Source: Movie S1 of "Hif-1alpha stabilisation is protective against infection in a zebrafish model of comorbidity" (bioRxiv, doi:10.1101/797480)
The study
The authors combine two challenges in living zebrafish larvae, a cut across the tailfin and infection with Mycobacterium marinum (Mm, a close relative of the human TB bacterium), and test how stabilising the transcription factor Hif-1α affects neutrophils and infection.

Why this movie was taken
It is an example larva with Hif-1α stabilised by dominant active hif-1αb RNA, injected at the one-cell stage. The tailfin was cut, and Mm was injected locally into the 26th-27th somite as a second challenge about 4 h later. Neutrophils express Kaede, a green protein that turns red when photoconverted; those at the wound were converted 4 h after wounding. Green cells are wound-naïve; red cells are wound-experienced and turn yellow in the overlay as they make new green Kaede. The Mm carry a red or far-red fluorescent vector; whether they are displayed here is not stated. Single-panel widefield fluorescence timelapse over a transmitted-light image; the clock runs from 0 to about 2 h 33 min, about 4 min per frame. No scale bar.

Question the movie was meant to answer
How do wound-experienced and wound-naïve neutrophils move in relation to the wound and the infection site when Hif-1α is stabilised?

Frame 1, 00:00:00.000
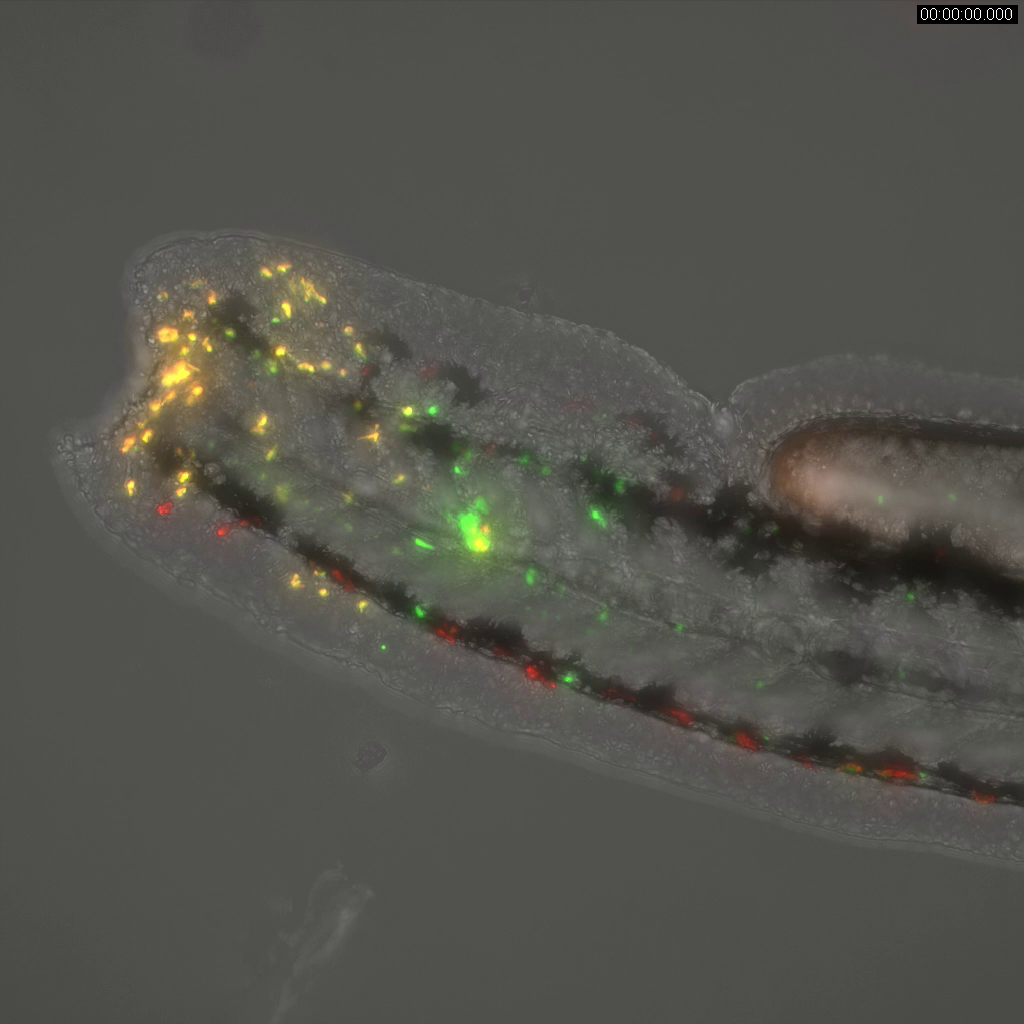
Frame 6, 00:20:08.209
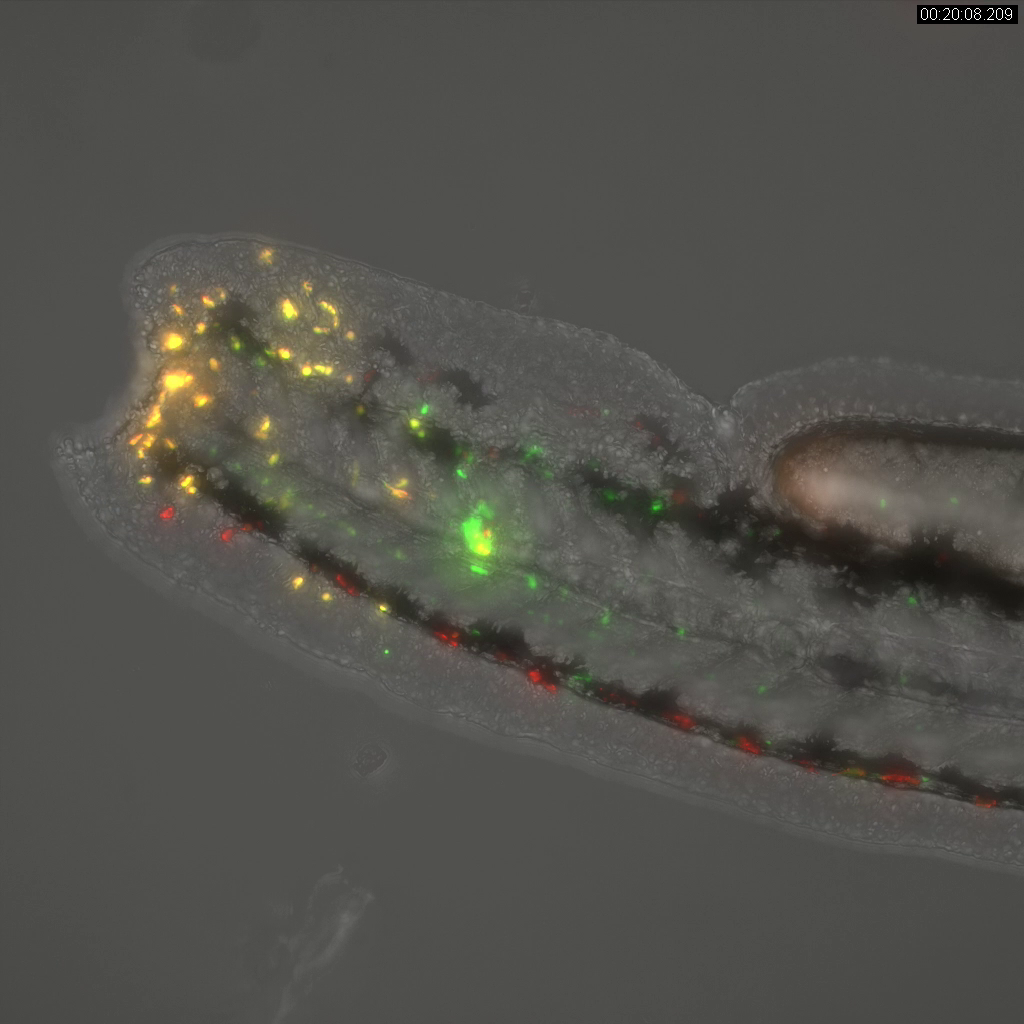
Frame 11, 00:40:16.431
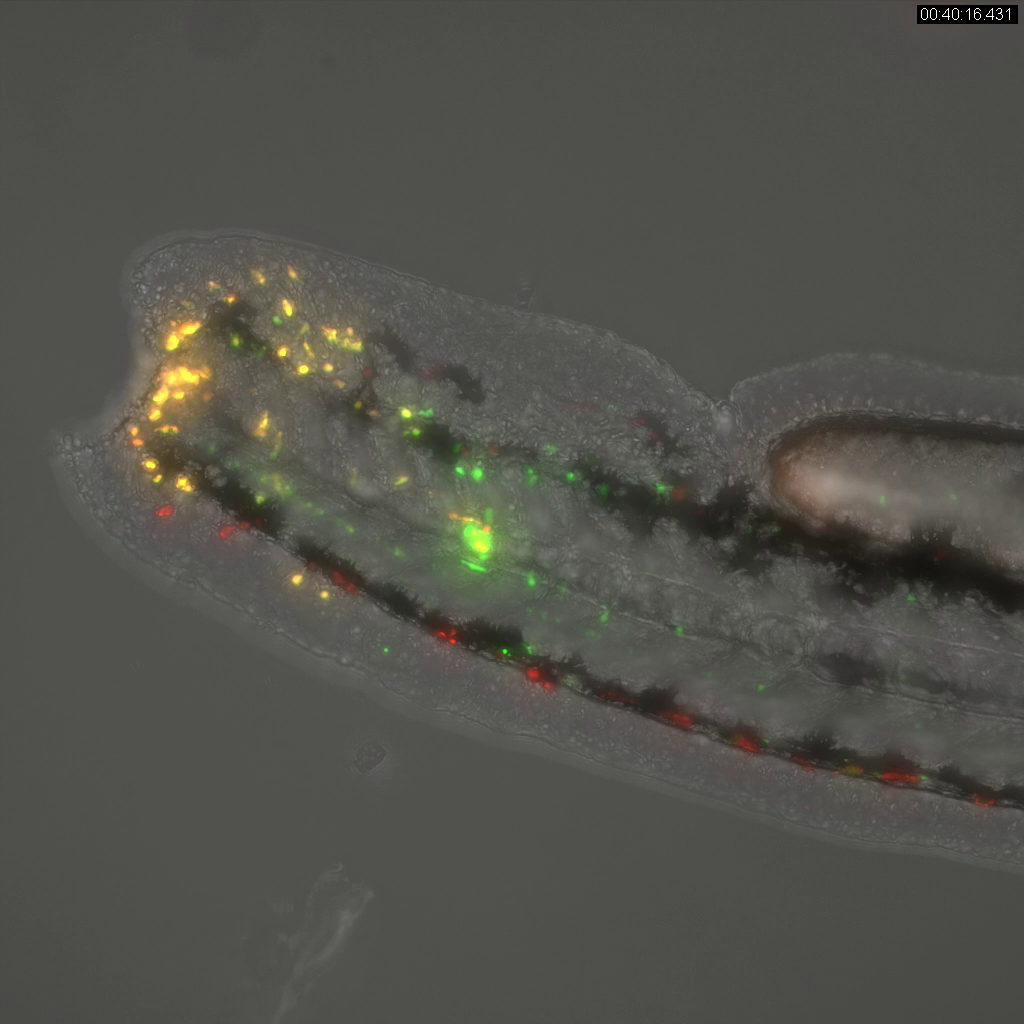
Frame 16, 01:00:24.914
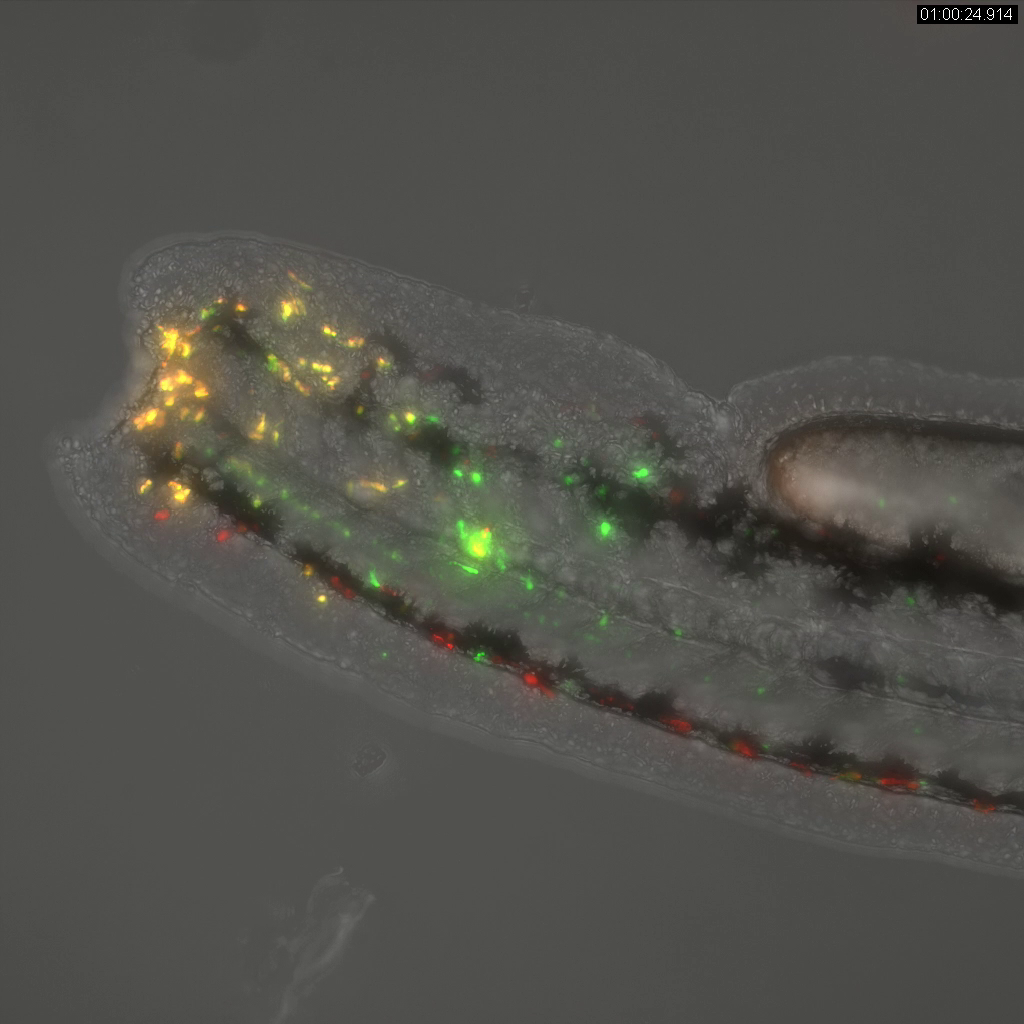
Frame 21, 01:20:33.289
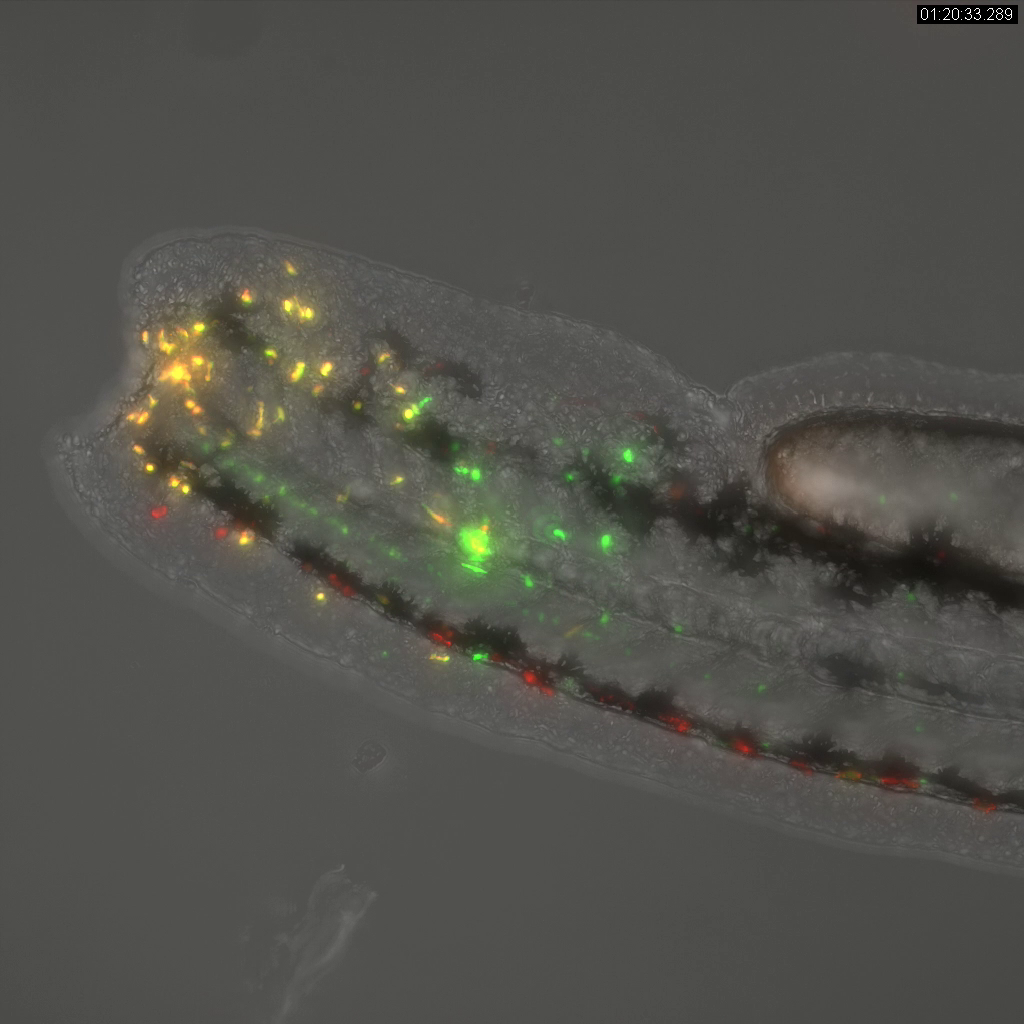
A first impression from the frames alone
A third focus: wound-experienced cells repeatedly stop or turn at the same trunk spot. Seen: the visitor returns to nearly the same place after all three infection visits and turns back there twice; a dimmer wound-experienced cell is parked nearby until about 84 min. A faint rounded feature in transmitted light appears to underlie this spot, and the visitor seems to bend around it at about 64-68 min. Inference: the spot may hold its own cue, such as a damaged muscle fibre, a second needle puncture, a few bacteria or a tissue barrier, rather than marking a balance between two distant gradients.

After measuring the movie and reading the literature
Shuttling immune cell keeps returning to one spot
In one zebrafish larva, one neutrophil that leaves an infection three times goes back each time along nearly the same narrow path to the same spot far short of the wound; nothing seen there marks a third attraction, and why it turns there remains untested.

The source paper shows this larva because a wound-experienced neutrophil moves repeatedly to and from the infection. The question here is whether its return point is a third focus.

The observation holds for one cell. After drift correction, 3 of 3 departures from the infection end beside a rounded bright structure at (365,486). Two turns there are seen, at frames 17-18 and 28, about 12 px apart; the movie stops as the cell arrives a third time. The structure is present throughout and is not cell glow. One parked experienced cell sits about 35 px away until frame 22, and a dimmer one lies on the structure's edge until about frame 20. The cell slows clearly only between frames 17 and 18, so "stops" is too strong.

A separate attractant is poorly supported. Naive neutrophils come within 20 px in 0 of 39 frames, against 39 of 39 at the infection, though other midline points also attract few. Both parked cells leave by frame 23, yet the visitor returns twice more, and no other experienced cell comes that close afterwards. There is no excess colour at the spot, but a few or undisplayed bacteria could be missed. The paper's own mock injections recruit neutrophils, so a second puncture would be expected to draw a crowd.

I then asked whether anatomy fixes the place. The cell's six legs overlap to 2-3.5 px along the middle of the path, and its first route joins that path beside the structure. But the test that this idea needs came out against it: no visible line lies under the path, whereas the same measure picks out the midline line 16-20 px away. No other moving cell uses the path, and the small shared bend is not needed to fit every leg. Unresolved tissue guidance therefore remains only slightly ahead of a plain balance between wound and infection cues. The structure lies in a midline band with weaker rounded features further headward; calling it a notochord cell is inference, and a surface sense organ is possible.

The paper reports the shuttling, but none of its seven figures or its supplement plots the return spot or path. It describes movement between two sites; this cell is never seen at the cut and turns roughly 200 px short. Oscillation between opposing cues is known in vitro. What is left is a repeatable turning place in one cell, cause untested. Plotting turning points of the other shuttling cells against somite boundaries would test it.

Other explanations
1. Balance of wound and infection cues alone (about 35%). For: the paper reports dithering in many cases; neutrophils oscillate in opposing gradients in vitro; nearly straight legs need no track; the track test is negative. Against: turns repeat to about a cell width beside a distinct structure. Not excluded.
2. Local attractant: damaged fibre, second puncture, stray bacteria (about 10%). For: two parked wound-experienced cells flank the spot early. Against: naive cells within 20 px in 0 of 39 frames, against 39 of 39 at the infection; source Fig. 2C shows mock injection alone raises neutrophil number at the injection site, so a second puncture should attract cells; both parked cells leave by frame 23, yet the visitor returns at 28 and 39; no other experienced cell within 20 px in frames 22-39; no red or green excess over the surrounding ring. Limits: other midline points also draw 0-16 naive frames, so the naive test is weak; few or undisplayed far-red bacteria could be missed.
3. A lateral-line neuromast or similar surface organ (about 7%). For: single, rounded, near midline. Against: no rosette seen; not resolved at 10x.
4. Coincidence (about 8%). For: only two complete turns in one cell. Against: third arrival at the same place.
5. Drift, glow or compression artefact: rejected for the structure and the turns.

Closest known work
Nearest: PMC3897492 (passages opened): neutrophils oscillate back and forth between opposing IL-8 and LTB4 gradients. Same: repeated reversals under two cues. Different: in vitro, no tissue. Left as new: only that, in one larva, one shuttling cell retraces its path and turns at the same place.
PMC4073276 (passages opened): leukocytes gather around the zebrafish notochord but do not enter it; E. coli inside the notochord, no shuttling in the passages read.
PMC4661044 (passages opened): wound-experienced Kaede neutrophils answer second insults like naive ones; no shuttling in passages read.
PMC3413999 (passages opened): neutrophils leaving tail wounds studied with drift-diffusion models; no fixed path in passages read.
PMC6422936, PMC7940759 (openings only): LPS alters neutrophil choice between competing cues, including oscillation. PMC7820375 (opening only): macrophages enter injured neuromasts, relevant to rival 3.

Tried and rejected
- Visible line under the shared path or steep entry: not found; the measure does respond to the visible midline line at +16 to +20 px (0.85-0.92). A separate short control line gave an erratic profile, so the measure is only moderately reliable.
- Other cells using the path: none moving; the only other detection was the parked cell at its edge (17 frames, frames 1-21).
- Red or green excess at the spot: none in 16 largely cell-free frames.
- Patch as glow from the cell: rejected. Patch as a solid barrier: weakened by the crossing at frame 19.
- Build-up of cells over time: rejected; only the visitor comes within 20 px in frames 22-39.
- One round feature per segment: not shown, spacing irregular. First peak list contaminated by pigment-cell edges, not used.
- Published version of the paper: not found among results.

